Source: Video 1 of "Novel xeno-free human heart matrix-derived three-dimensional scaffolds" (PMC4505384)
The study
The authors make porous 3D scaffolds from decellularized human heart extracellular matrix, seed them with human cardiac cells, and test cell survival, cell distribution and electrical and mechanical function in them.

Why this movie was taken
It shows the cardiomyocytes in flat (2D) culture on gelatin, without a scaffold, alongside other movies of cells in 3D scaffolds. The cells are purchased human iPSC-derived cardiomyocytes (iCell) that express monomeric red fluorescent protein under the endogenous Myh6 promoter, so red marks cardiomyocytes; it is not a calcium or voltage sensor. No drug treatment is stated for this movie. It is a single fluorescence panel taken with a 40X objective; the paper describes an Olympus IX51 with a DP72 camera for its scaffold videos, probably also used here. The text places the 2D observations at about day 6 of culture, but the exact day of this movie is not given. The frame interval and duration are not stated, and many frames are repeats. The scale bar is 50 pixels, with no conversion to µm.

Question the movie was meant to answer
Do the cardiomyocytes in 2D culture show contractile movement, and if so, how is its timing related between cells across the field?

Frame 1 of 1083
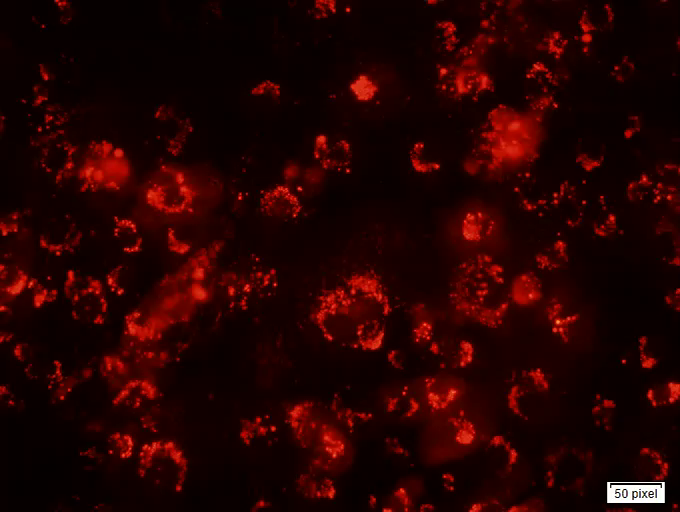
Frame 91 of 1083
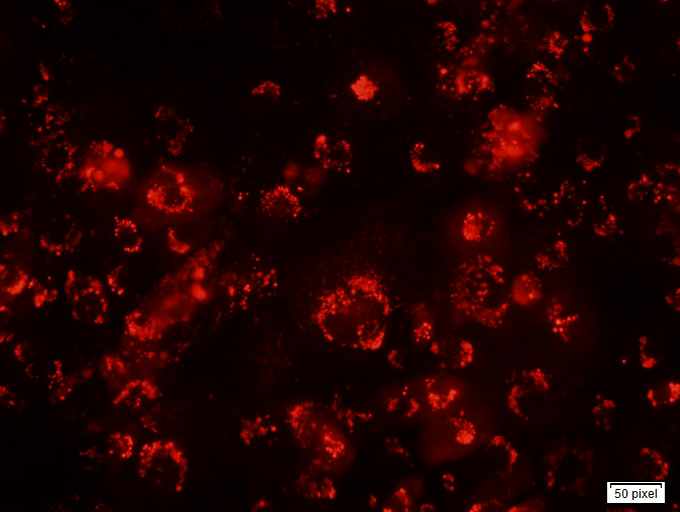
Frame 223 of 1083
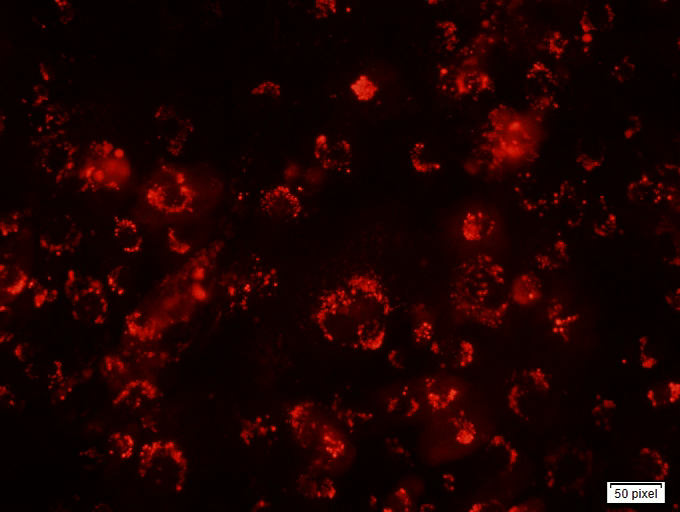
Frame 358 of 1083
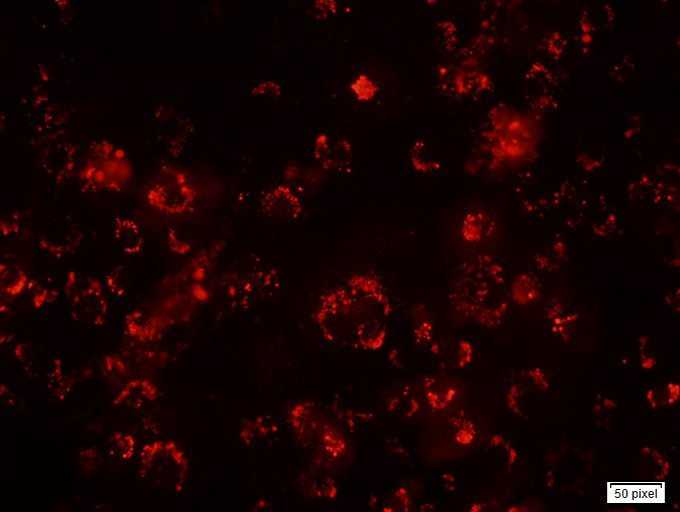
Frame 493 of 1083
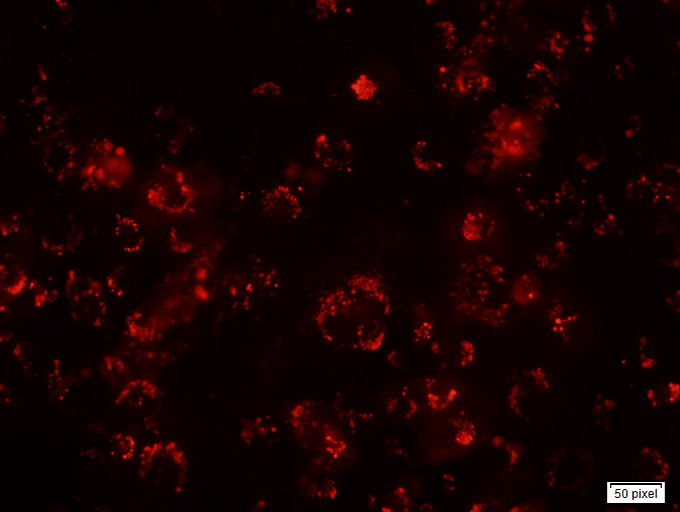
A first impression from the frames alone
Cells start each beat together but release in a fixed order. The tracked cells share an onset to within about two frames. The branched-granule cell then lets go after about four frames, the V-shaped cluster after about seven and the bright bodies after about eleven. Frame 493 shows the V-shaped cluster back while the bright bodies are still pulled, and frame 1033 shows it mostly back at the same stage. Synchronous depolarization alone would not fix this order. Cells may differ in action-potential duration, calcium removal or myosin kinetics (iPSC-derived cardiomyocytes are known to be electrically heterogeneous), or late cells may be held stretched by stronger neighbours. If electrical, gap junctions are synchronizing the upstroke without equalizing the mechanical decay.

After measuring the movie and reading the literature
Heart cells start together, let go in order
In one flat sheet of stem-cell-derived heart cells, three tracked spots began moving almost together but sprang back in the same order in 34 of 34 beats, and several spots were pulled past their resting place, which suggests that neighbouring cells tug on one another.

What cannot be tested comes first: there is no force, voltage, calcium or soft-substrate comparison here, and no second 2D movie. The timing is seen; the cause is inferred.

The movie shows one field of human iPSC-derived cardiomyocytes beating on gelatin. I tracked the named granule clusters through 34 beats. The first reader's timing is right: the branched-granule cell returns halfway at 4.2 file frames, the V-shaped cluster at 7.9, the two bright bodies at 11.8, in that order in 34 of 34 beats. Their onsets span at most 2.4 frames; 19 of 34 beats meet the stated two. Onset is graded in the same direction as release.

Return is not simply each cell relaxing. The branched cell is pulled a second time in 33 of 34 beats. Six of ten tracked objects swing past rest in at least 30 of 34 beats; a seventh does so in 16, and the branched cell and both bodies never do. Around the V-shaped cluster, shortening turns into stretch in 34 of 34 beats at four of five radii. The bodies' wider surroundings are stretched in every beat, but within 25 pixels the late strain is near zero. Around the branched cell the sign depends on window size; at the finest scale it shortens early and is mostly relaxed late, as the first reader would expect. I therefore cannot say which of these cells holds force.

The best reading is a tug-of-war: a shared trigger, unequal forces or force durations, and redistribution through attachments (about 70%). Cell-to-cell differences in force duration may well feed it. Activation delays in an elastic sheet fit much of the motion too (96.6-98.2%). They predict more disorder at onset, whereas disorder was larger at release in 33 of 33 beats.

A 10X scaffold movie had nearly uniform release (13.3-15.3 frames), but it is not a matched control; three other movies could not be measured.

The source paper says only 'beating synchronously' and plots no 2D motion. The phenomenon is in print: PMC9299844 reports, in monolayers including iCell2 on rigid surfaces, synchronous starts then differing, multiphasic motion in adjacent regions despite uniform action potentials, removed by soft gel or detachment, with a model of cells stretching neighbours. What is left here is finer detail in one field: a counted release order and one measured shortening-to-stretch site. Traction with voltage imaging, or relaxing one neighbour, would decide the cause.

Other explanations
1. Cell-autonomous differences in action potential, calcium removal or myosin kinetics directly set each spot's release. For: durations 5-11 frames; duration-stretch elastic models fit 96-99%; at the finest scale the branched cell really does shorten early and is mostly relaxed late, matching the first reader. Against as a full account: reversals (at least 30 of 34 beats, 6 of 10 objects) and second pulls (33 of 34) need outside pull. PMC9299844 found uniform action potentials across such regions. About 17% as sole cause; a contribution to the tug-of-war is likely and untested.
2. Activation delay alone. For: onset and release order agree (rho 0.81; 26 of 34 beats); delayed-copy elastic models fit 96.6-98.2%. Against: release spread about 6 frames versus first-movement spread 1.5; short delays need large cancelling weights; onset slope is 1.4-1.5 times steeper, so delays predict more disorder at onset, but release was larger in 33 of 33 beats. A plane explains only 4% (onset) and 12% (release) of timing. About 9%, not excluded.
3. Passive viscoelastic or adhesion differences with equal forces. For: slow tails. Against: reversals in opposite directions. About 3% alone.
4. Artefact. Against: 34 of 34 order, noise 0.01-0.03 px against 1.2-2.7 px motion. About 1%.

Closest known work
Nearest: PMC9299844 (opened), J Physiol 2021, hiPSC-CM monolayers incl. iCell2 on glass/plastic. Same: synchronous start, then differing and multiphasic motion in adjacent regions over about 100 um, local differences in contraction duration, average profile constant from beat to beat; a model in which some cells shorten and stretch neighbours, then give way. It also has AP, calcium, soft-gel and detachment tests, absent here. Left as new: granule-level order counted over 34 beats, and a shortening-to-stretch reversal measured around one cluster.
PMC7511828 (opened): contraction from multiple sites, relaxation wave from the sheet centre, 'central region may be passively stretched'. Sheet scale, not cell order.
PMC6895104 (opened): strain and synchronicity maps of beating cardiomyocytes; method; no release order in passages read.
PMC8886216 (opened): regional synchronicity maps; no fixed release order in passages read.
PMC13574337 (opened): sarcomere tug-of-war within single hiPSC-CMs, largely stochastic between beats, unlike the fixed order here.

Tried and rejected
- Strain sign at the branched cell as evidence against early release: withdrawn; it flips with window size.
- 'Bodies are stretched all beat': narrowed to their wider surroundings (40-60 px); near zero at 25 px. Coarse 48-px patches at 45 px radius also lost the late stretch (13 of 34).
- The V result also weakened in the coarse 45 px fit (13 of 34) but was recovered with finer tracking.
- Optical flow and correlation on Videos 2A, 3A, 3B: no usable beats; one script failed on an argument.
- Planar wave not supported; amplitude as cause weak, rho 0.16.
- Rigid delayed copies of one waveform: 90%; delay plus stretch: 93%. Elastic delay-only and duration-only models fit 96-99%, so fit alone cannot decide.

